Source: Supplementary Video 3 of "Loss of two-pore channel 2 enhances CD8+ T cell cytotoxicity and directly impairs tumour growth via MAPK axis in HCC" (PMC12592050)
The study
The authors knock out either of two lysosomal ion channels, TPC2 or TRPML1 (ML1), in human (Hep3B) and mouse (RIL175) liver cancer cells and compare them with wild type, including how pH changes around particles the cells are given.

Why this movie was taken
It is one of a set following a single pH-sensor microparticle in each cell line; this one is Hep3B ML1 knockout. The sensors are silica particles carrying FITC (pH-sensitive) and RBITC (reference). The single panel is a grey transmitted-light-like view with the tracked particle drawn as a filled circle and its path as a line, coloured by local pH: cyan = neutral, magenta = acidic. Other round objects are not labelled. Confocal time-lapse experiments ran over 15 h at 37 °C and 5% CO2; this file's frame interval and exact span are not stated, and no clock is printed. Scale bar 5 µm.

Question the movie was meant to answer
How does the particle move, and does the pH around it change over time?

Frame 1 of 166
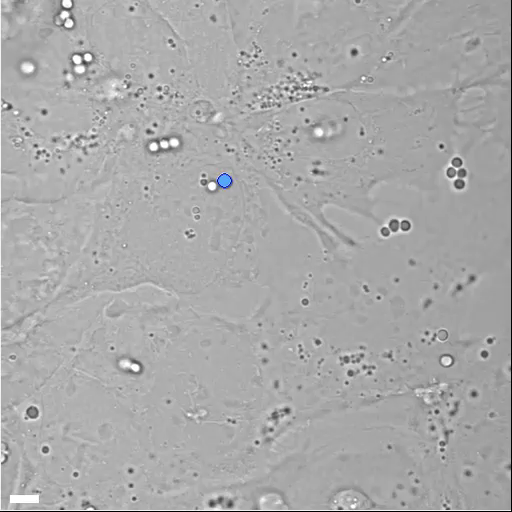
Hep3B liver cancer cells lie flat and spread here, with thin overlapping edges and clusters of small, refractile granules that are probably lipid droplets mixed with endolysosomal vesicles; unlabelled contrast cannot separate them. Cells can engulf micrometre-sized silica particles into a membrane compartment, which matures by fusing with endosomes and lysosomes while the V-ATPase pumps in protons. Motors on microtubules usually carry such compartments toward the cell centre. TRPML1 releases calcium and other cations from late endosomes and lysosomes, and in other cells this supports membrane fusion and lysosome transport. Its reported loss here therefore tests whether delivery and acidification still proceed. On the sensor, FITC dims as pH falls while RBITC gives a reference, so their ratio reports the particle's immediate surroundings.

The tracked particle sits over or within a thinly spread cell region, touching a neighbouring round object that is probably another particle. Its pH code lies between the two extremes, closer to neutral, so its surroundings may already be mildly acidic, as in an early endocytic compartment. A particle still outside, or only partly enclosed, remains possible, because this view shows no enclosing membrane. No path has been drawn yet, so transport cannot be judged.

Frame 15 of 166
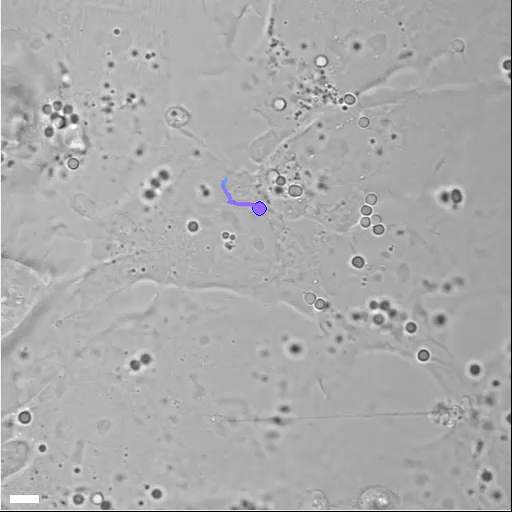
The compartment around the tracked particle is acidifying while the cell moves it several micrometres. The sensor's pH code shifts steadily from near neutral to about midway toward acidic, as expected if the V-ATPase is pumping protons into a sealed compartment. This strengthens the case for uptake, though no membrane is resolved. If the knockout is as reported, TRPML1 is not strictly required for this early acidification; its rate cannot be judged without wild type.

Transport has two legs with probably different drivers. In the first, the particle moves about 3–4 µm, and its adjoining particle, a small pair beside it and a triplet farther off move 3–6 µm broadly the same way, so cytoplasmic flow or cell movement is enough. It then nearly stops, while the pH code keeps shifting, so acidification does not depend on continuous movement. In the second leg it runs about 5 µm at an angle toward a granule-rich region that also holds other probable particles. Its former neighbours do not follow, which suits a motor-driven run along microtubules. The adjoining particle separates during the first leg and follows its own course of about 8 µm, so the two probably did not share a tight compartment.

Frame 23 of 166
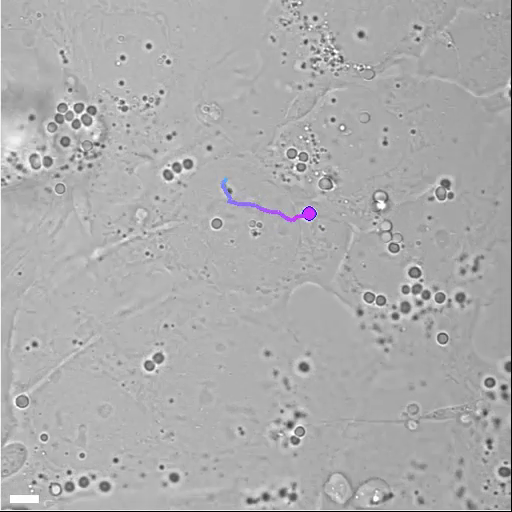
The compartment holding the particle is still acidifying in transit: the sensor shifts gradually from midway to close to the acidic end of its code. This suits continued V-ATPase pumping with low proton leak, and probably late-endosomal or lysosomal maturation, though no fusion is resolved. If TRPML1 is absent as reported, the channel is not essential for reaching this strongly acidic range.

The particle travels about 9 µm further, mostly along one heading, then bends near the end. Much of this is probably carriage by the cell: neighbouring particles and granules shift roughly 4–5 µm in broadly the same direction, while others move by different amounts, which argues against simple stage drift. The nearby cell margin also reshapes into a concave arc, as expected of a moving or retracting cell. The remainder may be motor transport.

The earlier reading of a run toward the granule-rich region weakens, because that cluster moves along too and stays about 6 µm away.

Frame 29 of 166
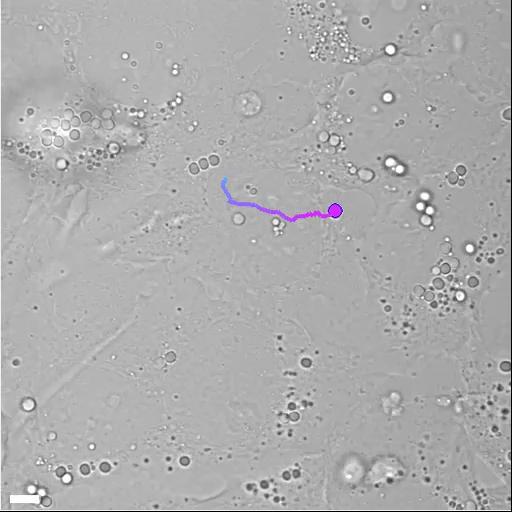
The sensor's compartment appears to have reached an acidic steady state. Its pH code, already near the acidic end, deepens only slightly and then holds while the particle advances about 4 µm. Proton pumping is probably now balanced by leak, as in late endosomes and lysosomes elsewhere, although the code may simply be near the end of its range. If TRPML1 is absent, the channel is not needed to hold this acidity over this interval.

The particle creeps and jitters, then moves faster. Its nearest neighbours advance nearly as far in the same direction, so the cell probably carries most of this motion, leaving a net motor contribution under about 1 µm. Displacement varies across the field, and a thick cell body nearby shifts inward as its compact particle cluster spreads into a band, suggesting independent cell or cytoplasmic movement.

The concave margin noted earlier vanished with a focus change, so it is weak evidence for retraction; the particles' brightness reversal is also focus, not pH.

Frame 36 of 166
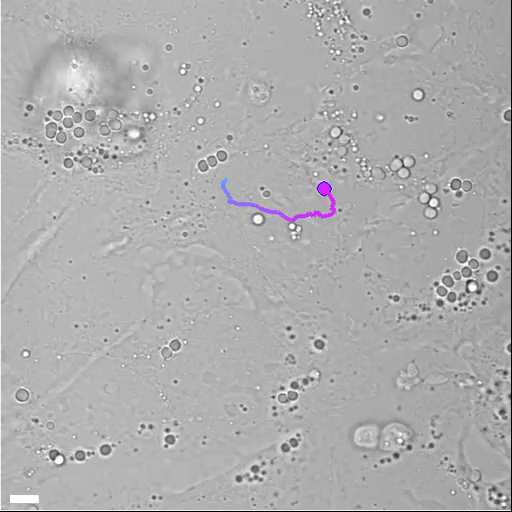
The cell now moves the sensor's compartment independently of its surroundings. The particle barely advances at first, then turns back and accelerates, ending about 4 µm from where it was, with roughly half of that in the last step. Nearby particles and granules instead keep drifting about 2–4 µm along the earlier heading, roughly crosswise to the turn, so relative to them it travels about 6 µm. This is the clearest evidence so far for active transport, probably along microtubules, although local cytoplasmic flow remains possible. The gap to the granule-rich region narrows, making a run toward it plausible again.

The pH code stays near its acidic end through the pause and turn, supporting a stable, sealed acidic compartment. If TRPML1 is absent, neither this movement nor acid retention strictly requires it.

The out-of-focus dome of the thick cell rounds up and shifts about 10 µm away from the particle cluster, which stays in place. The cluster may therefore lie in a thinner part of that cell or in another cell beneath it, so the earlier link between the two weakens.

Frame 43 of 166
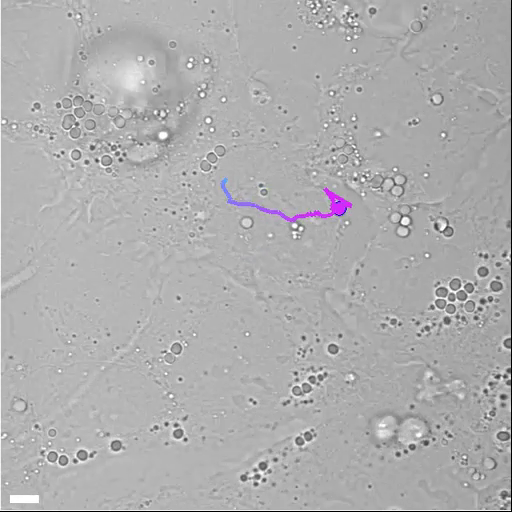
The cell keeps shuttling the acid compartment back and forth rather than carrying it steadily in one direction. The particle reverses its last turn, covers about 4 µm in one step, then backs up about 1 µm and creeps, ending near its earlier path. Neighbouring particle groups barely shift during the fast step, so motor transport is likely, perhaps with opposing motors or changes of track. A brief local cytoplasmic surge remains possible.

Over the whole interval, the granule-rich region and adjacent groups shift about 3–6 µm, closing on the particle. This weakens the idea of a sustained run toward those granules: much of the approach is theirs. The pH code stays near its acidic end, so if TRPML1 is absent, the compartment holds its acid through abrupt movement without it.

The thick cell's dome advances about 8–9 µm, and a bright particle beneath its edge follows by about 5 µm, while the adjoining cluster moves only 2–3 µm. That cell is probably migrating or reshaping, with only some particles closely coupled to it.

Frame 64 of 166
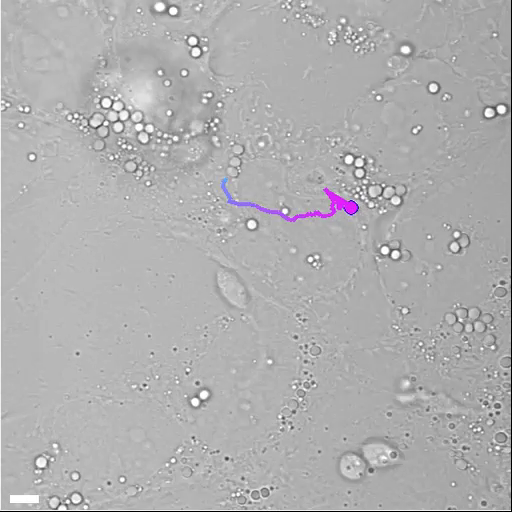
The cell keeps the acid compartment within a small zone instead of sending it on a new long run. The particle barely moves at first, backs up about 2 µm, then returns about 3–4 µm, ending roughly 2 µm from its previous position. Opposing motors or intermittent tethering could do this, though local flow could contribute. Its pH code creeps slightly closer to the acidic end, so slow net acidification probably continues after the fast phase; the earlier steady state was only approximate. If TRPML1 is absent, this prolonged acid retention does not require it.

The granule-rich region also shifts toward the particle, and the gap narrows from about 6 to 2–3 µm. They may be gathering beside the nucleus, if the smooth oval area bordering both is one; no fusion is visible. A particle group formerly beside those granules separates by several micrometres, so nearby cargoes are not rigidly coupled.

The thick cell's dome slows while its particle cluster catches up and curves along its edge. This revives the earlier suggestion that they belong to the same cell.

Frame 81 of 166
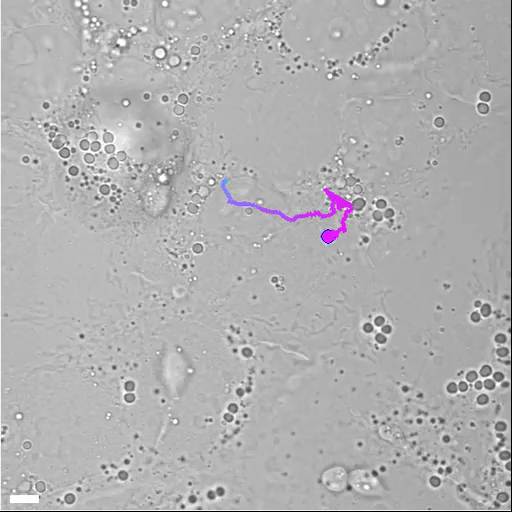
The cell keeps the sensor's compartment acidic while a broad movement of cells and cytoplasm sweeps it out of its small zone. The particle creeps, advances faster, pauses, then slips sideways, ending about 6 µm away. Most of the field shifts the same general way, by about 4 µm to more than 10 µm, so stage drift may contribute but cannot explain the unequal displacements. Cells probably move or reshape together, and motor transport cannot be isolated here. The pH code remains at its acidic end, so if TRPML1 is absent, the cell still retains acid through this displacement.

The granule-rich group moves only about 3–4 µm, and its gap to the sensor reopens to about 5 µm. This corrects the suggestion that they were gathering together: their approach was temporary.

The thick cell's dome and particle cluster now move similarly, by about 8 µm, further supporting that they belong to one cell. The particles' reversal from bright to dark reflects focus, not pH.

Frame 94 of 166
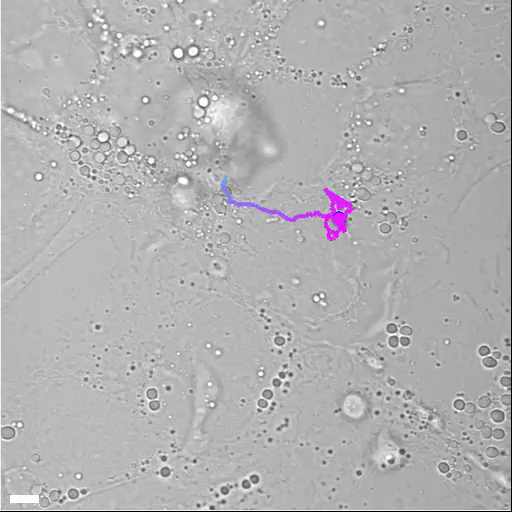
The cell loops the acid compartment back into its earlier zone. The particle moves back 3–4 µm in small steps, reverses by about 2 µm, then turns again, ending roughly 4 µm from where it was. Reversals like these fit intermittent motor transport or tethering, but nearby cargoes also move. The granule-rich group shifts about 2 µm broadly the same way, the adjoining particle triplet about 2 µm nearly oppositely, and groups farther off about 4–7 µm sideways. Local flow or cell reshaping may therefore drive part of the loop. The pH code stays at its acidic end, so no acid loss is detected; if TRPML1 is absent, retention through this movement does not need it.

The thick cell's dome stays beside its particle cluster, then in the last step it is gone from there and a raised body stands about 15 µm away, while the cluster barely moves. If this is the same dome, it was probably a loosely attached rounded cell lying over a flat, particle-laden one, which weakens the earlier single-cell reading; a second cell drifting in remains possible.

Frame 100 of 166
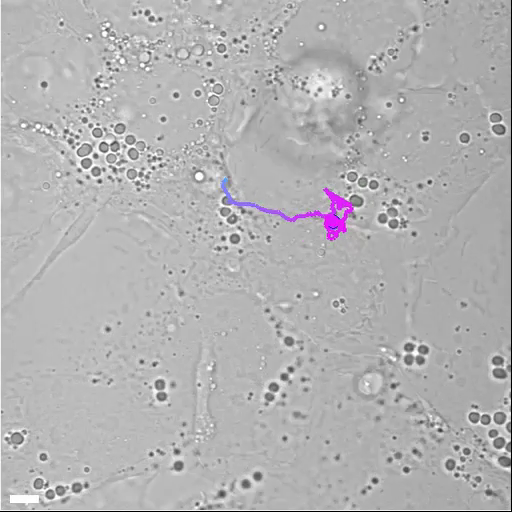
The cell now holds the acid compartment almost still: the sensor settles about 1 µm back in small steps. Its nearest large neighbour shifts by a similar amount in broadly the same direction, so slow cytoplasmic drift would be enough, without any motor run. The pH code stays at its acidic end, which adds only duration to the earlier evidence for acid retention without TRPML1, if it is absent.

The main event is in the raised cell, which glides about 17 µm across the flat layer and shows ruffle-like folds. It passes over a row of granules that stays in place, while a particle pair formerly beneath it moves only about 3 µm. This supports a loosely attached, migrating cell separate from the particle-laden one. The sensor's compartment does not follow it, so the two are probably not in the same cell. The smooth area exposed behind it may be a nucleus below or its own thin lamella. The particles' final darkening is focus, not pH.

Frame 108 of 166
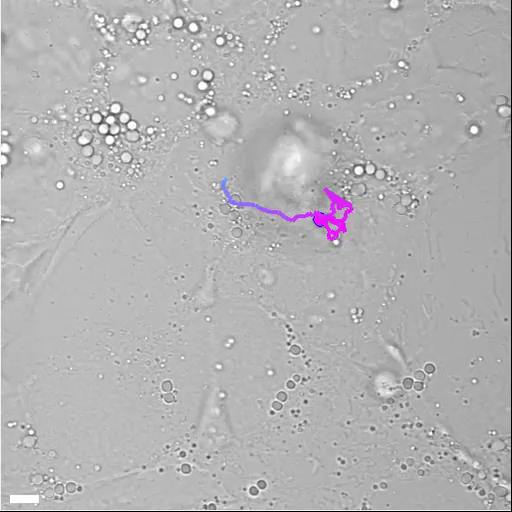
The raised cell now throws its bulky body back across the flat layer, toward the sensor. At first it stays put while ridge-like folds sweep over the smooth area beside it. A thin strand then stretches toward a small rounded body, and the cell body jumps about 11 µm into that smooth area before slowing. Folding followed by body advance suits actin-rich ruffling at the front and actomyosin contraction pulling the body forward, though neither is labelled. This favours the smooth area being its own thin lamella over a nucleus below. The granule row remains behind, again suggesting that those granules belong to a different cell.

The sensor's compartment creeps only about 2 µm, beginning before the jump, while nearby particles shift 2–4 µm broadly the opposite way. Slow motor transport or local shear could produce this; being swept along by the raised cell is unlikely. Its pH code stays acidic, so the compartment shows no detectable acid loss even as the cell body closes in. The particles' brightening is focus, not pH.

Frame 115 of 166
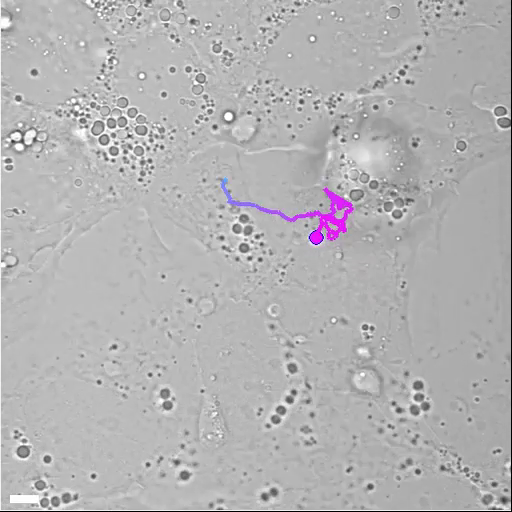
The raised cell reverses again, with its bulky body shuttling across the flat layer rather than migrating steadily. It first shifts about 5 µm toward the small rounded body as a thin strand or fold forms between them. It then swings back and moves about 15 µm over the granule-rich region. A long, thin ridge remains on its trailing side, probably a membrane fold or retraction fibre pulled out by actomyosin contraction. Particles beneath its new position move only about 1 µm, further evidence that they belong to another cell. The smooth area is exposed again behind it, so a nucleus or flat cell below becomes as plausible as the lamella favoured earlier.

The sensor's compartment moves about 3 µm, fastest midway. The adjoining particle triplet and a small nearby particle shift 2–3 µm in broadly the same direction, so shared cytoplasmic or cell movement suffices, without a motor run. Its pH code stays acidic, with no detectable acid loss as the raised cell departs. The particles' darkening is focus, not pH.

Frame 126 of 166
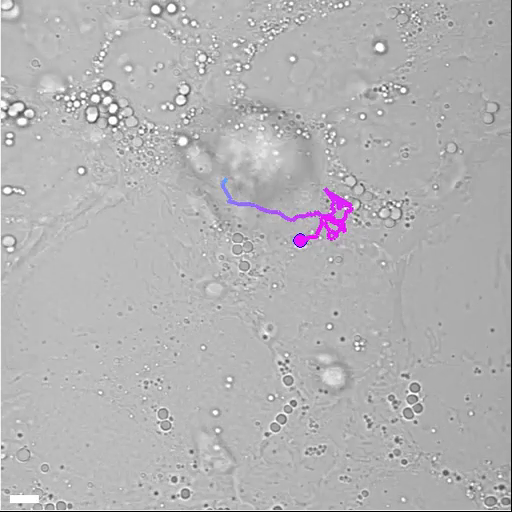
The raised cell swings its bulky body back across the flat layer for about 18–19 µm, with faster phases midway and near the end. The long ridge disappears early as this return begins, and fine folds appear over the smooth area ahead of the body. This fits slack membrane being taken up while actomyosin contraction pulls the cell forward, and again favours a thin lamella lying over that smooth area. The small rounded body and the bright particle beside it shift together by about 8–9 µm, mostly as the cell reaches them, so it probably pushes or drags them. Granules it crosses largely stay behind.

The sensor's compartment moves about 3 µm, fastest at first, then pauses, slips back slightly and resumes. It roughly follows the raised cell's direction, but not its timing. The adjoining triplet shifts about 3 µm nearly at right angles, and a small nearby particle under 1 µm, so short motor-driven steps regain plausibility, although local shear remains possible. The pH code stays acidic, with no detectable acid loss.

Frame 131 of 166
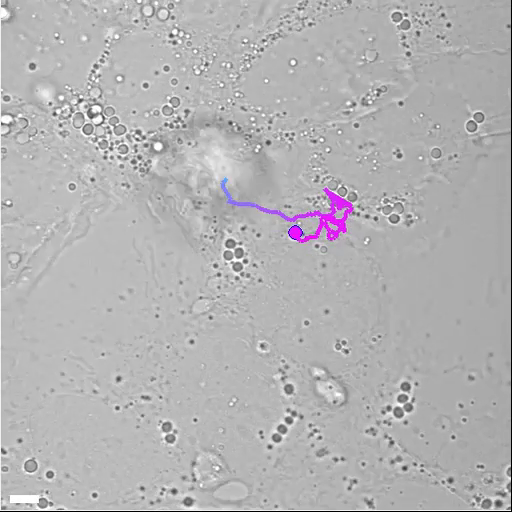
The raised cell continues its swing: its bulky body holds roughly in place at first, then moves about 8–9 µm farther toward the small rounded body, in the same direction as before. As it does so, its dome becomes smaller and fan-like folds spread over its advancing side, partly hiding the rounded body. This fits ruffling membrane ahead and actomyosin contraction shifting the bulk of the cell, though neither is labelled. The bright particle beside it moves about 4 µm ahead of the advance, beginning before the dome does. This weakens the earlier idea that the cell body simply pushes it and favours a connection through a thin protrusion. A ridge appears beside a granule row well behind the cell, but it does not visibly join the dome, so it may be the edge of another cell.

The sensor's compartment pauses, then turns and moves under 2 µm. A small nearby particle pair moves about 2–3 µm broadly the same way, while the four-particle group shifts only about 1 µm, so local cytoplasmic shear or flow is at least as plausible as a motor step. The pH code stays acidic, with no detectable acid loss.

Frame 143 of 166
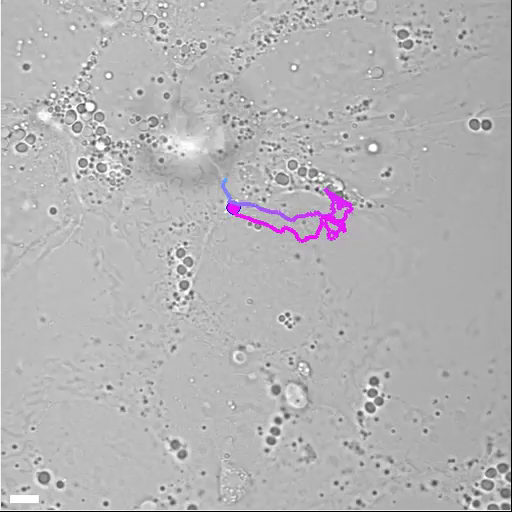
The cell holding the sensor carries its acid compartment on the longest steady advance since early on, about 11 µm, returning to within about 5 µm of where tracking began. Most of this is probably bulk carriage: the granule-rich region with its triplet shifts about 7 µm and the four-particle group about 9 µm in broadly the same direction, and that group stretches into a column. Farther particles move only about 1–5 µm, so stage drift cannot explain it and cell migration or contraction is likely. The small excess leaves little room for motor transport. The pH code stays acidic, so there is no detectable acid loss, still without TRPML1 if it is absent.

The raised cell first draws in its fan-like folds and becomes more compact, again exposing the small rounded body. It wavers while the sensor keeps advancing, then swings about 8 µm away only at the end, so it is unlikely to be towing the compartment. A thin strand on its trailing side is probably a retraction fibre.

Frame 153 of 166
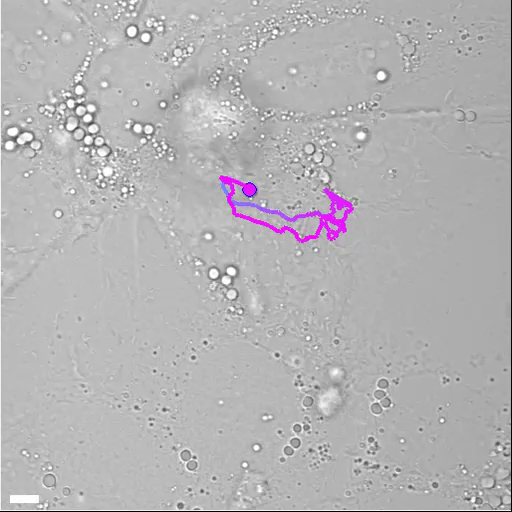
The cell brings the acid compartment almost exactly back to where tracking began, about 5–6 µm in uneven steps, then turns it sharply away by about 5–6 µm, over half of it in one fast step. The first leg passes a four-particle group that hardly moves, so motor transport or local flow is plausible there. The turn coincides with a shift of about 5 µm by that group in a similar direction, as its column gathers into a compact quartet, so bulk carriage probably dominates the second leg. Groups elsewhere move only 1–4 µm, some nearly oppositely, which argues against stage drift. At its original position the sensor now reads close to the acidic end, so the change in pH belongs to the compartment rather than the location, still without TRPML1 if it is absent.

The raised cell swings about 12 µm away, returns and settles as a broader, softer dome, perhaps beginning to spread, though focus also changes. Its trailing strand is no longer visible. The sensor's compartment leaves the dome's edge while the dome barely moves, further evidence against towing.

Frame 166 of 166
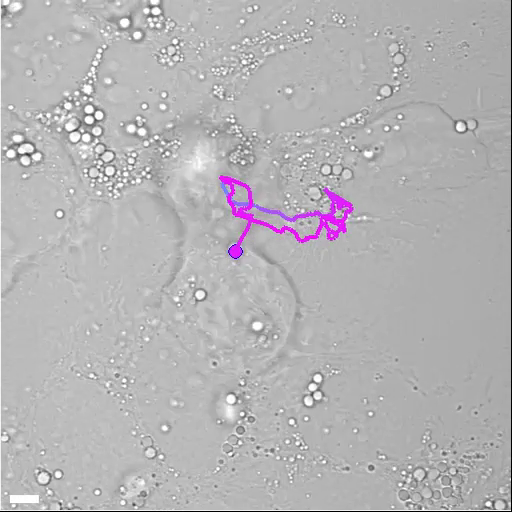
The cell ends the record by sending the acid compartment into a spreading lamella. The sensor first moves about 3 µm, wavers by 1–2 µm, then accelerates for about 6 µm, fastest in the last two steps. Meanwhile, thick-edged membrane narrows around the four-particle group to a waist about 6 µm wide. It then widens into a rounded lobe about 20 µm across, probably through actin-driven spreading, and the group spreads into a row and disperses. Bulk flow could therefore carry the sensor, though motor transport remains possible.

The raised dome lowers and shifts about 10 µm toward the lobe, staying 16–17 µm from the sensor during the final run. This weakens my claims that the dome belongs to another cell and never tows the compartment.

The pH code stays acidic to the end, slipping back by only a few percent of its range, too little to call an acid leak. If TRPML1 is absent, this compartment acidified early and held its acid without it; one particle, with no wild type in this record, cannot reveal a partial defect.

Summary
A Hep3B cell, reportedly lacking TRPML1, probably enclosed the sensor particle and acidified the space around it, as expected if the V-ATPase pumps protons into a sealed, maturing compartment. At frame 1 the sensor already read between neutral and acidic. It then shifted quickly, even while nearly stationary, coming close to the acidic end by frame 23. After a near-plateau at frames 24–29 it crept about a tenth of the scale further by about frame 115, then held, slipping back only marginally at the end.

Movement continued long after the fast acidification. The particle was about 20 µm from its start by frame 29, shuttled within a small zone until about frame 115, returned to its starting position by about frame 150, then ran into a spreading lamella, ending about 12–13 µm from the start. Neighbouring particles often moved with it, including during its first leg, so cell movement and cytoplasmic flow probably carried much of this. Runs and turns its neighbours did not share, clearest in frames 11–15 and 29–43, suggest motor transport as well. Frame interval is not stated, so no rates follow.

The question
The movie answers clearly for this one particle and only partly for the knockout. The particle moves stepwise, with pauses and reversals, out and back along a looping path. Its surroundings acidify once, mostly between frames 1 and 23, then deepen slowly and show no meaningful recovery. Frames 1, 15, 23 and 29 show the fast change; frames 36, 64, 94 and 126 show the slow tail. Near frame 150 the particle is back at its start but reads acidic, so pH follows the compartment's history, not position. If the genotype is right, TRPML1 is not essential here. The companion wild-type Hep3B recording shows one sensor that also moves from near neutral to a similarly acidic reading and stays there. With single particles, no calibrated pH scale and no time base, slower or weaker acidification cannot be excluded.

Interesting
1. A raised cell shuttles back and forth over flat neighbours, up to about 26 µm in one direction with a pause (frames 94–144). It could be weakly attached, tethered or preparing to spread. The motion is clear; its separateness is uncertain, since its dome later shifts toward the lamella. Membrane labelling with z-stacks, plus myosin inhibition, would test this.

2. Particles travel as groups that line up, gather and disperse, while the sensor leaves its first neighbour. Groups could share a compartment or merely be swept together. Grouping is clear, its cause is not. Labelling LAMP1 and microtubules, with brief nocodazole treatment, would separate these.

3. Small refractile granules look more abundant late than at frame 1; a crude count rises by nearly half. This could be lipid or lysosomal storage, which TRPML1 loss causes in mucolipidosis IV. However, the same count rises nearly as much in the companion wild-type recording, so particle loading, culture time or focus is at least as likely. BODIPY and LysoTracker counts in wild type, knockout and TRPML1-rescued cells, with and without particles, would test it.

